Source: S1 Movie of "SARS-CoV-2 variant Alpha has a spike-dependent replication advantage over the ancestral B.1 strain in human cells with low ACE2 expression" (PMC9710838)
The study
The authors compare an early SARS-CoV-2 strain, B.1 (carrying the spike change D614G), with the variant of concern Alpha (lineage B.1.1.7) in many cell lines, primary airway cultures, organoids and hamsters, looking at growth, entry into cells and spike processing.

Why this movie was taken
It is part of the first comparison of the viruses in immortalized cell lines. Vero E6 cells (a monkey kidney line) were exposed to virus for 1 hour at a multiplicity of infection of 0.01, then given full medium and imaged live every 30 min for about 72 h on a Zeiss LSM800 microscope. Three panels side by side: B.1 (left), Alpha isolate 1 (B.1.1.7/v1, middle), Alpha isolate 2 (B.1.1.7/v2, right). Grey images with no fluorescent marker described; virus itself is not labelled. The printed clock gives hours postinfection (hpi). No scale bar; no uninfected panel.

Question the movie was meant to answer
Does visible virus-induced cell damage (cytopathogenic effect) appear in each culture, when, and does its timing differ between the viruses?

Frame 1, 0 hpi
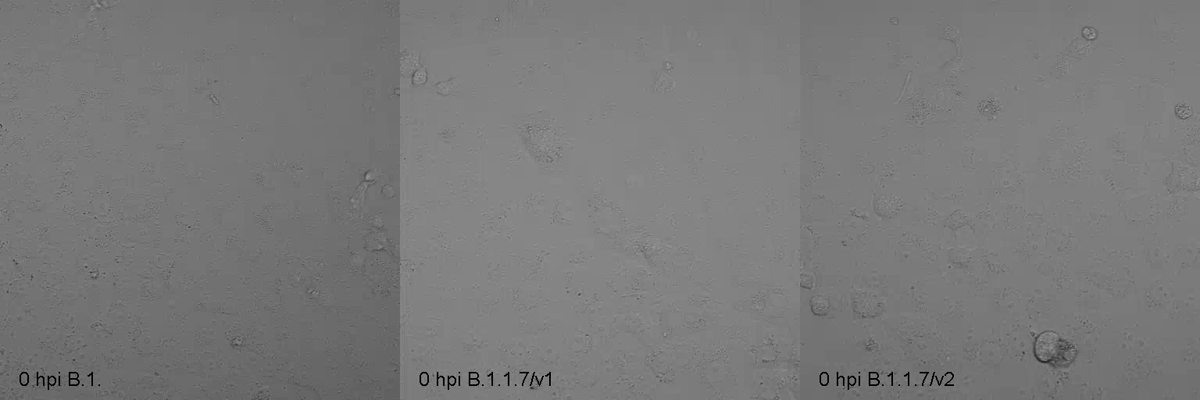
Vero E6 cells are monkey kidney epithelial cells that grow as a flat, adherent sheet, held to the dish and to one another by adhesions and an actin cytoskeleton. From other work, they carry abundant ACE2, the receptor for spike, but little of the surface protease TMPRSS2, so virus enters mainly through endosomes, where cathepsins activate spike. They also cannot make type I interferon, so an infected cell cannot use it to warn its neighbours. At a multiplicity of 0.01, only about one cell in a hundred should be infected at first; widespread damage would therefore require several rounds of replication, release and spread. The experiment asks whether Alpha's spike and other mutations change when that damage appears.

At 0 hpi the cells look well spread in all three cultures: they are so thin that their borders barely show, and mostly their granules, probably organelles and vesicles, give contrast. A few cells are rounded, and the v2 culture has more of them, including a large swollen body beside a granular clump. This is too early for viral killing, so these are probably dividing, loosely attached or already dying cells, and form the baseline against which later rounding must be judged.

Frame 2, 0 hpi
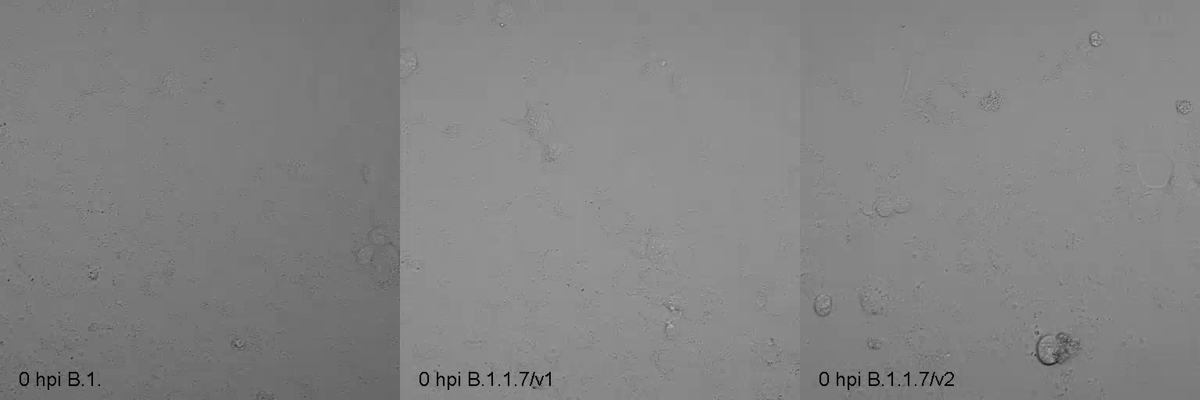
The monolayers are still behaving like living, remodelling epithelium, with no sign of virus-induced damage. The clock still reads 0 hpi, so less than an hour has probably passed: time for virus to bind ACE2 and enter endosomes, but too little for a replication cycle, which from other work takes several hours.

Individual cells nevertheless change shape. In B.1, a rounded cell with a trailing process is no longer visible, having either flattened or drifted off, and two domed cells now sit side by side nearby. In v2, a single rounded cell has given way to adjoining rounded bodies, and v1 gains a small compact pair. These pairs could be new daughters, since mitotic cells loosen their adhesions and round up, but no chromosomes or cleavage furrow can be followed here. The swollen body in v2 persists, consistent with a cell damaged before infection. Isolated rounding therefore cannot yet be read as cytopathogenic effect.

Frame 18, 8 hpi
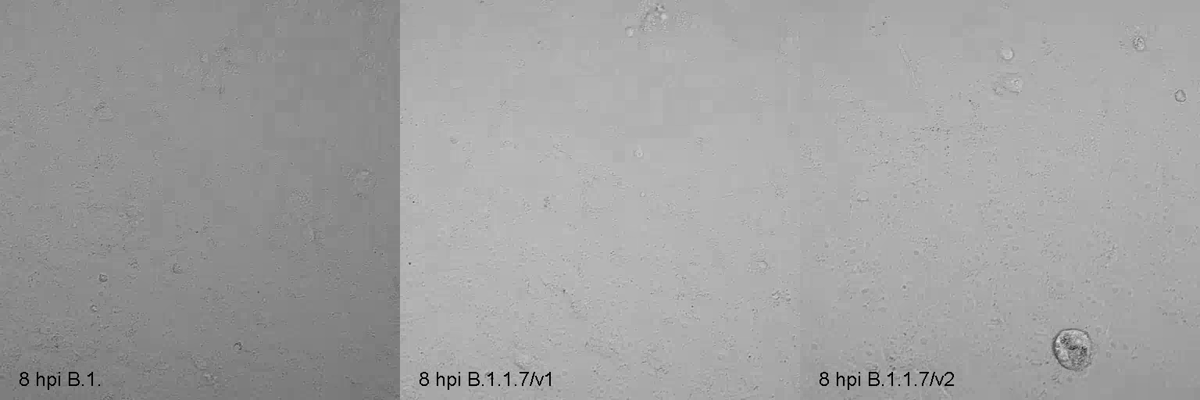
The monolayers remain intact through the first 8 hours, with no spreading rounding, gaps or detachment in any culture. From other work, the few cells infected at this multiplicity are now probably building replication membranes and releasing their first progeny, so infection can be well under way inside cells that look normal. The matching appearance therefore says little yet about how fast each virus replicates.

In v2, the domed cells present at the start have mostly flattened or left, while single rounded cells come and go, including one in v1 visible at 7 hpi but gone by 8, as expected if some are dividing. Small compact bodies in B.1 instead persist for hours, too long for ordinary mitosis, so they are more likely dead cells or remnants. The swollen v2 body turns over and its granular clump comes to lie within its outline, suggesting a loosely held, probably dying cell or aggregate, without damage spreading to neighbours.

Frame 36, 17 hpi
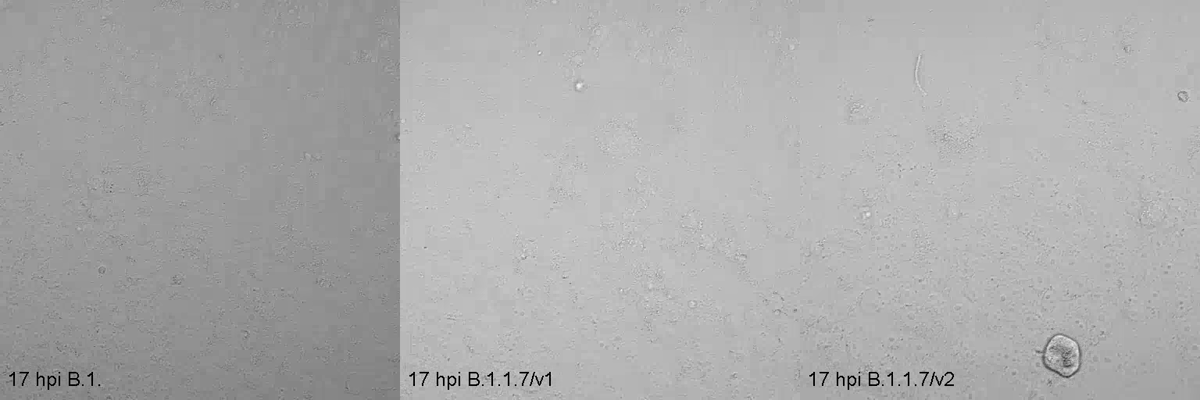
The monolayers stay intact through 17 hpi: in none of the three cultures do neighbouring cells lastingly round up together, pull apart or leave gaps. From other work, released virus is abundant around infected Vero E6 cells by 10 hours (PMC7654748), so first progeny should by now have reached new cells, and a second round of replication is probably under way. Visible damage lags behind because a cell keeps its adhesions and cytoskeleton while making virus, and most cells may still be uninfected. So the frames give no evidence yet that either Alpha isolate kills earlier than B.1.

Rounded cells appear singly or in small groups and are mostly flat again within an hour. In v1, one large rounded cell at 15 hpi is replaced by two adjoining bodies half an hour later, as expected of a division, and a short row of rounded cells at 16 has flattened by 17; a v2 cell near 16 hpi shows at a single view. That turnover fits division better than accumulating viral death. The swollen v2 body fades along one side between 12 and 14 hpi, with a small bright fragment lying outside it, then regains a smooth oval outline by 15-16. It may have partly deflated and swollen again, or simply rolled; the cells around it remain flat.

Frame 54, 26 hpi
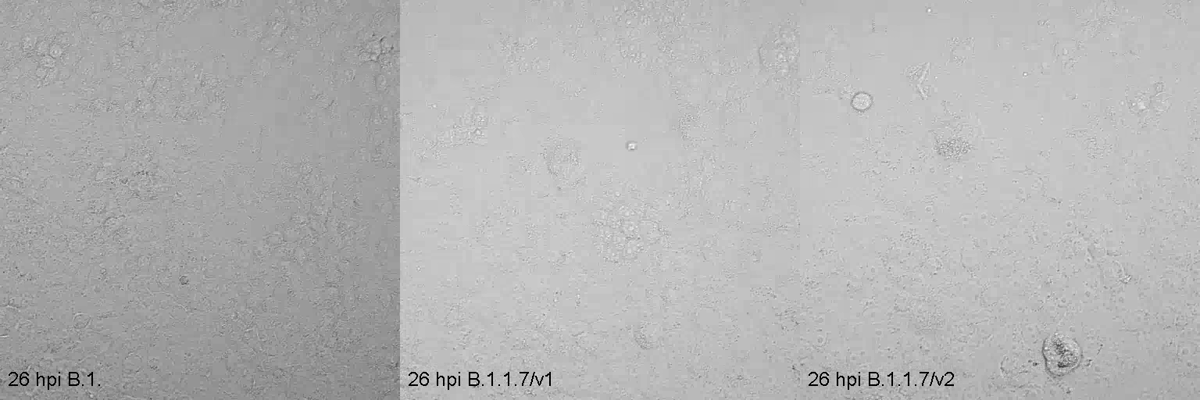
Groups of neighbouring cells are becoming visible as cobbled clusters, more likely because the sheet is filling up than because virus is damaging it. In v1, a patch of flat cells starts to show rounded outlines around 20 hpi and by 26 hpi is a compact granular mosaic. In B.1, similar clusters emerge from about 21 hpi in several places at once. Cells crowded by continuing division stand taller, so their borders and nuclei gain contrast; because the clusters sit beside unchanged areas, a focus shift alone is unlikely. The same clusters form at these hours in a companion Alpha v1 culture given tenfold less virus, long before damage appears there, which also favours crowding. Early infected foci or cell fusion (the rings could be clustered nuclei) remain possible without an uninfected panel.

No culture has opened gaps or shed its sheet, so the viruses cannot be ranked. In v2, one cell domes up at 18 hpi and stays a smooth round body from 19 hpi, too long for ordinary mitosis, while the swollen body turns ragged, probably degenerating further.

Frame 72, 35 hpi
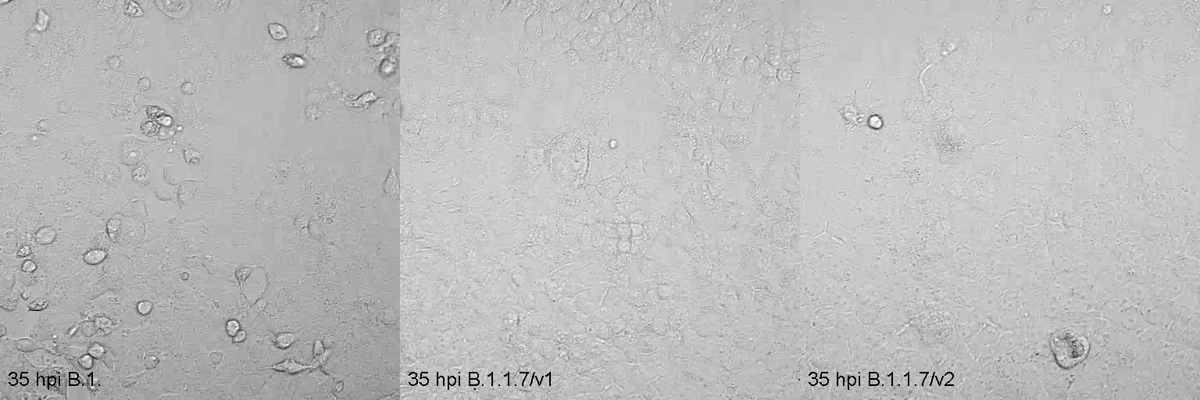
The B.1 culture now shows clear cytopathogenic effect: cells lose their hold on dish and neighbours and contract into rounded or spindle-shaped bodies. The first appear around 29-31 hpi at the edges of the field, where a small bare hole opens beside them by 31-32; by 35 hpi they are scattered across it, and strongly contracted cells have risen from under 1% of the field at 27 hpi to about 6% by 34. Some stay rounded for hours. One cell rounds at 31, two neighbours join it by 33, and small bodies, perhaps blebs or debris, lie beside the clump at 35, which fits dying cells better than mitosis. Curved edges nearby show cells pulling away from one another. The rise over about six hours probably reflects many cells infected in a later replication round reaching collapse together.

Neither Alpha culture shows comparable rounding. In v1, outlines sharpen across much of the sheet, and the 26 hpi cluster persists as a tight mosaic with a few strongly bordered cells, still flat and joined, so packing explains it better than damage. In v2, the persistent round body shrinks abruptly at 27-29 hpi and stays compact beside a ragged remnant, a local death. Damage thus appears first in B.1, though one field per virus cannot show whether Alpha replicates, spreads or kills more slowly.

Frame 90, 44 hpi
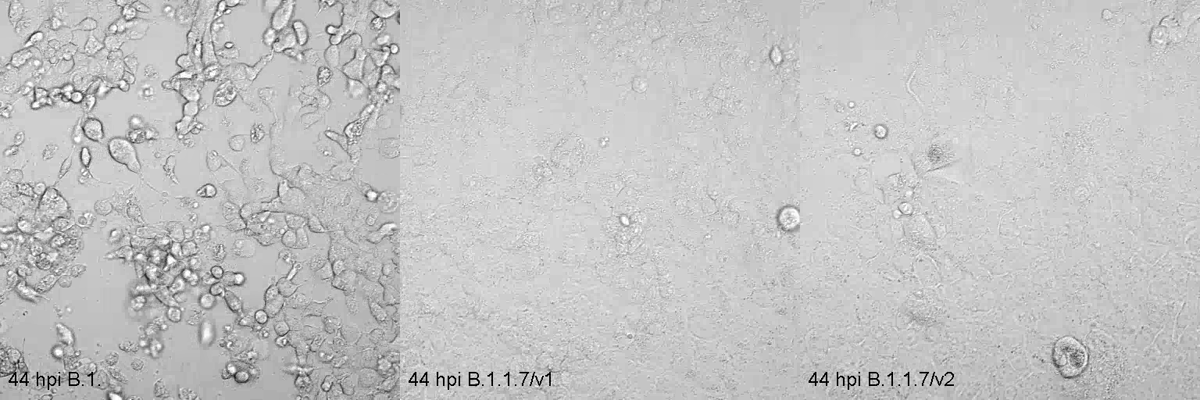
The B.1 monolayer has collapsed: most cells in view have lost hold of the dish, and once neighbours stop anchoring each other, tension probably pulls the survivors inward. Contraction accelerates from 36 hpi, broad bare spaces open on one side by 37-38 and spread by 40-41, and by 44 the cells lie in clumps and strands. The clumps show that cell-cell contacts can outlast attachment to the dish. Thin tethers left behind mark the last adhesion points. One contracted, tailed cell draws its tail bulb into a broadening body between 40 and 44 hpi, so retraction explains at least part of its growth and swelling is uncertain. The side of the field that was still flat at 38-40 hpi retracts last, fitting infection maturing at different times across the sheet.

Both Alpha sheets remain continuous, with damage still local. In v1, one cell rounds by 37 hpi, stays so until 42 and shrivels to a granular remnant by 43, too long for mitosis; a few others round at 43-44 and could still be dividing. In v2, a small group at the edge of the field domes up from 41 and is drawn into adjoining rounded bodies by 44, while a granular patch raises a sharp edge from 43 and the cell beside it begins to pull in. Onset in v2 thus trails B.1 by more than 10 hours, without revealing which viral step is slower.

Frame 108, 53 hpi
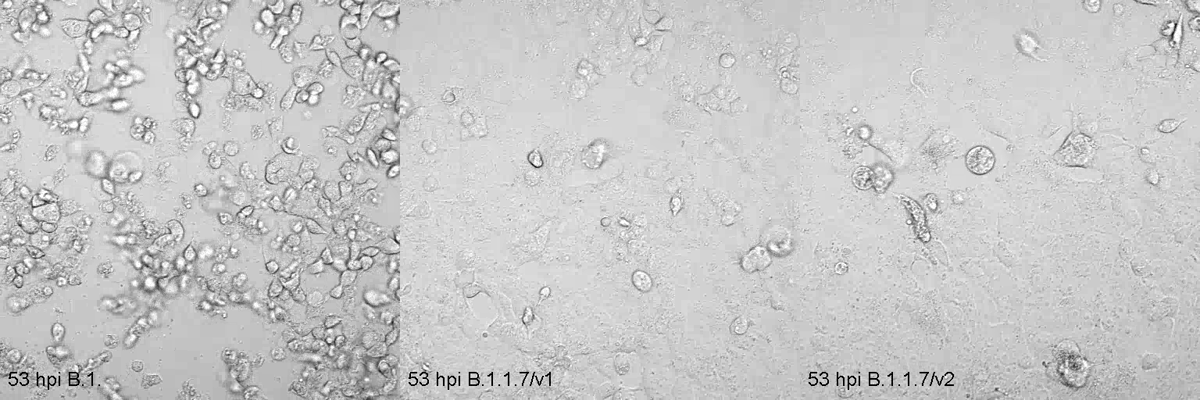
Virus-induced damage is now probable at several places in both Alpha cultures, and its extent trails B.1 by about 19 hours. In v2, the edge group stays contracted, the cell beside the granular patch contracts by 46 hpi and stays so, and its neighbour then shrinks into a narrow, granular body by 52-53, while other cells round up farther away. In v1, scattered cells round from 47-49 hpi, and some stay that way; the edge cell that rounded at 44 hpi remains rounded for hours, which favours damage over mitosis. A first small hole opens in v1 beside a contracted cell between 50 and 53. Both sheets still largely hold, so infection is probably maturing cell by cell, without showing whether entry, replication or spread is slower.

In B.1, surviving flat cells retract and the clumps tighten. The tailed cell loses its tether between 47 and 48 hpi, then rounds up and gains a pale, clear region by 53, which suggests failing control of water and ions or a large bleb. By then it and some nearby clumps blur, probably because they are lifting off the dish.

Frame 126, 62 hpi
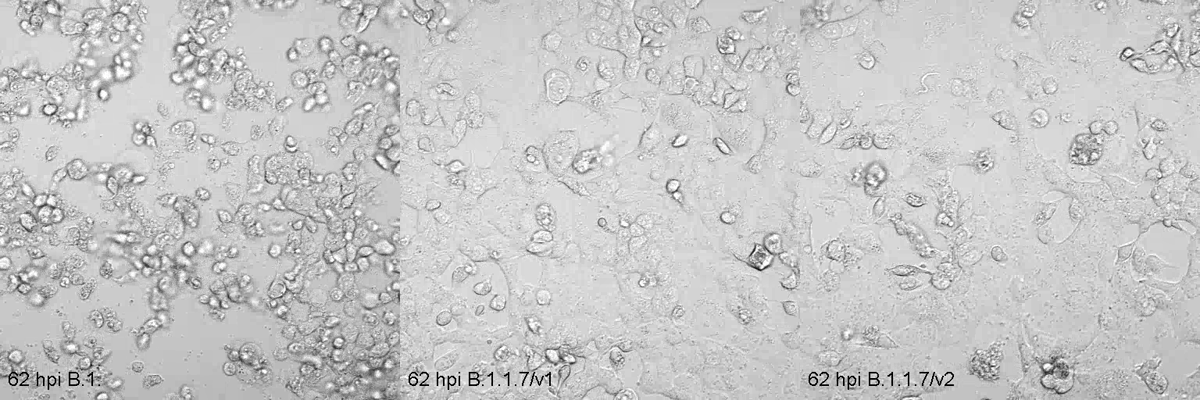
Virus-induced damage now breaks open both Alpha sheets, so these viruses appear delayed rather than unable to kill Vero E6 cells. In v2, cells beside the contracted narrow body pull up one after another from 56 to 62 hpi, consistent with local spread, although bystander cells may simply lose their anchors. Smooth, curved edges border the new gaps, as expected when tension pulls on the remaining adhesions. One large granular cell next to the swollen body contracts from 54 hpi between taut strands; when these let go at 58, it recoils into a granular lump with two clear blebs, the plainest blebbing so far. A large round cell shrinks to a lobed, tethered remnant by 57, resembling apoptotic fragmentation. The narrow body blurs at 56 but is sharp again by about 60, so it probably shifted out of focus rather than leaked.

In v1, rounding and separation become widespread from about 59 hpi. B.1 has little attached sheet left to lose. Alpha damage at 62 hpi covers about as much of the field as B.1 damage did at 38, so the lag has grown to about 24 hours, similar for both isolates. Without an uninfected panel, ageing medium could contribute to this late damage.

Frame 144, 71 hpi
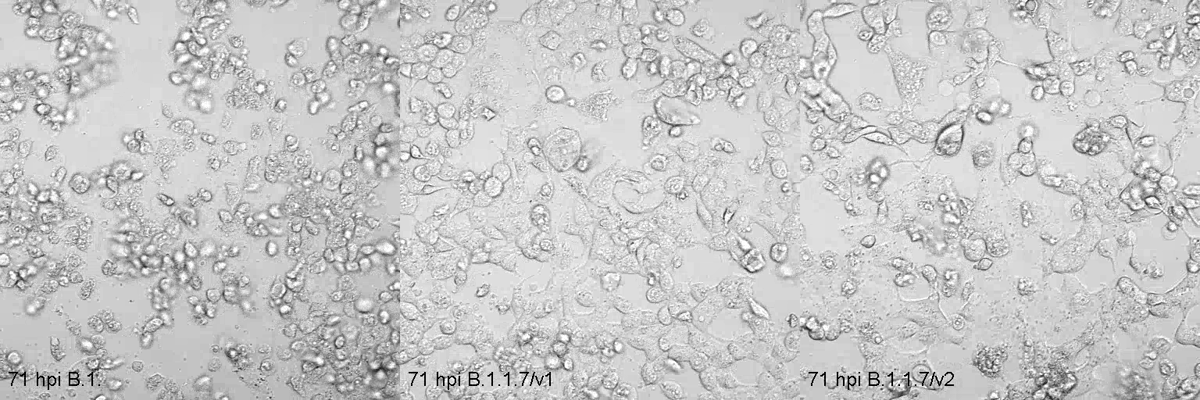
Both Alpha cultures are now in the collapse that B.1 went through near 42 hpi, so the lag has widened to 25-30 hours: damage not only started later but spread across the sheet at about half B.1's speed. In v2, flat cells contract between 64 and 68 hpi and gather into clumps of rounded bodies joined by taut tethers. A bare gap opens beside a line of cells by 67, and the line thickens into a cord along it by 70-71, probably because cells still gripping one another pull together as their hold on the dish fails.

Dying cells take different forms. A flat granular patch near the swollen body, much larger than its neighbours, contracts into a dark, lumpy mass by 65-67 and then blurs, probably lifting off; it could be a giant or fused cell. An elongated v2 cell, or group of cells, draws up into lobes by 67 and a beaded chain by 71, suggesting blebbing. A broad body rounds sharply by 68, then becomes teardrop-shaped, while smooth pale spheres nearby may be swollen blebs or emptied cells.

In v1, rounding is widespread, but more sheet remains connected; one field cannot establish a difference between isolates. B.1 changes little, as expected once most cells have already collapsed.

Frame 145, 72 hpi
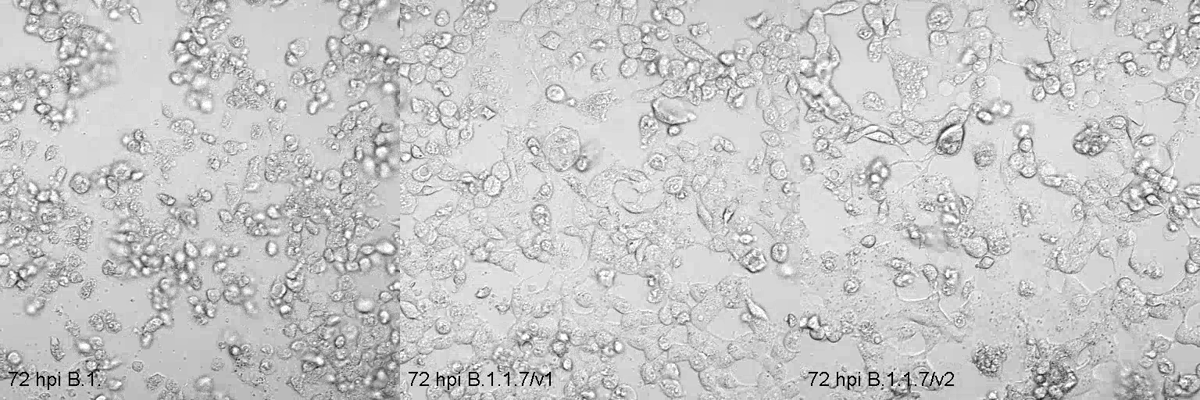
In this last interval, v2 cells are still dying one by one within an already broken sheet. A triangular granular cell beside the cord draws in its ragged free side, where smooth, clear bulges now stand out. These are probably blebs, formed where membrane detaches from the actin cortex and cell pressure pushes it outward. This supports the bleb reading of the similar pale spheres nearby, which persist. A few rounded bodies also become distinct near the cord's far side, by local rounding or by drifting in. The teardrop cell and its tethers hold almost unchanged, so some adhesions still bear load.

v1 and B.1 barely change: v1 keeps connected flat cells among rounded ones, while B.1 remains clumps and remnants. All three cultures therefore end with cytopathogenic effect, but both Alpha isolates start well over 10 hours after B.1 and reach comparable collapse only 25-30 hours after it. Slower entry, replication, spread or killing could each explain that delay. A small error in starting dose could not by itself, since in a companion culture tenfold less B.1 delays its damage by only about 6 hours.

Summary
Vero E6 cells form a flat sheet held by adhesions to the dish and to one another. At a multiplicity of 0.01, few cells are infected at first, so widespread damage probably requires repeated rounds of replication and spread. All three sheets look intact through 17 hpi, with isolated rounded cells but no spreading damage. Cobbled clusters at 20-26 hpi probably show crowding: the v1 cluster stayed flat and joined long after.

B.1-infected cells begin rounding at 29-31 hpi beside a first small hole and are scattered across the field by 35; broad gaps open at 37-41, and clumps and strands remain by 44. The Alpha sheets still largely hold then. Probable local damage appears in v2 from 41-46 hpi and in v1, after one isolated death, from 47-49; the first holes open at 50-56 and both sheets break up around 56-62. By 72 hpi both contain many rounded, contracted cells, although v1 keeps connected flat areas. As cells lose their anchorage, tension probably draws survivors into the clumps, cords and tethered bodies seen late.

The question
Cytopathogenic effect appears in all three cultures, earlier with B.1. At 35 hpi B.1 has many rounded cells, whereas v1 is largely flat and v2 shows only isolated damage. By 62 hpi B.1 is clumps and bare dish while both Alpha sheets are breaking up, and at 72 hpi all three are damaged. The lag is about 12-19 hours at onset, about 24 when the Alpha sheets break open and 25-30 at collapse. Both Alpha isolates share it; v1 and v2 cannot be ranked.

A companion movie with tenfold less virus shows the same order, which supports the difference between the viruses. Still, there is one field for each, no uninfected panel and no viral label, and the delayed step remains unknown. Other Vero E6 studies disagree: Alpha grew more slowly than a B.1.351 isolate in one (PMC8227137) but earlier than a B-lineage strain in another (PMC8716835).

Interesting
Alpha damage unfolds more slowly as well as later. Damaged area rises from 10 to 50% of the field in about 7 hours with B.1 but 15 with either Alpha isolate. Tenfold less B.1 delays damage by only about 6 hours and barely slows its rise (8.5 hours), so a modest dosing error is an unlikely explanation; slower replication, spread or killing fits better. Confidence is moderate; count rounded and nucleocapsid-positive cells over time across many fields and matched doses.

Cell-cell contacts outlast attachment to the dish: B.1 clumps persist from 44 to 72 hpi, and v2 forms cords. Infection may weaken matrix adhesions first, or contraction may simply overcome them. The pattern is clear, the cause uncertain; image cadherin and paxillin, with and without myosin inhibition.

Dying cells take different forms: a B.1 cell gains a pale, clear region, while v2 cells form lobes, beads and blebs, and large granular cells, possibly fused, contract into lumpy masses. More than one death pathway may operate, or these may be stages of one. Confidence is low; combine caspase and membrane-permeability reporters with caspase inhibitors and a nuclear stain.

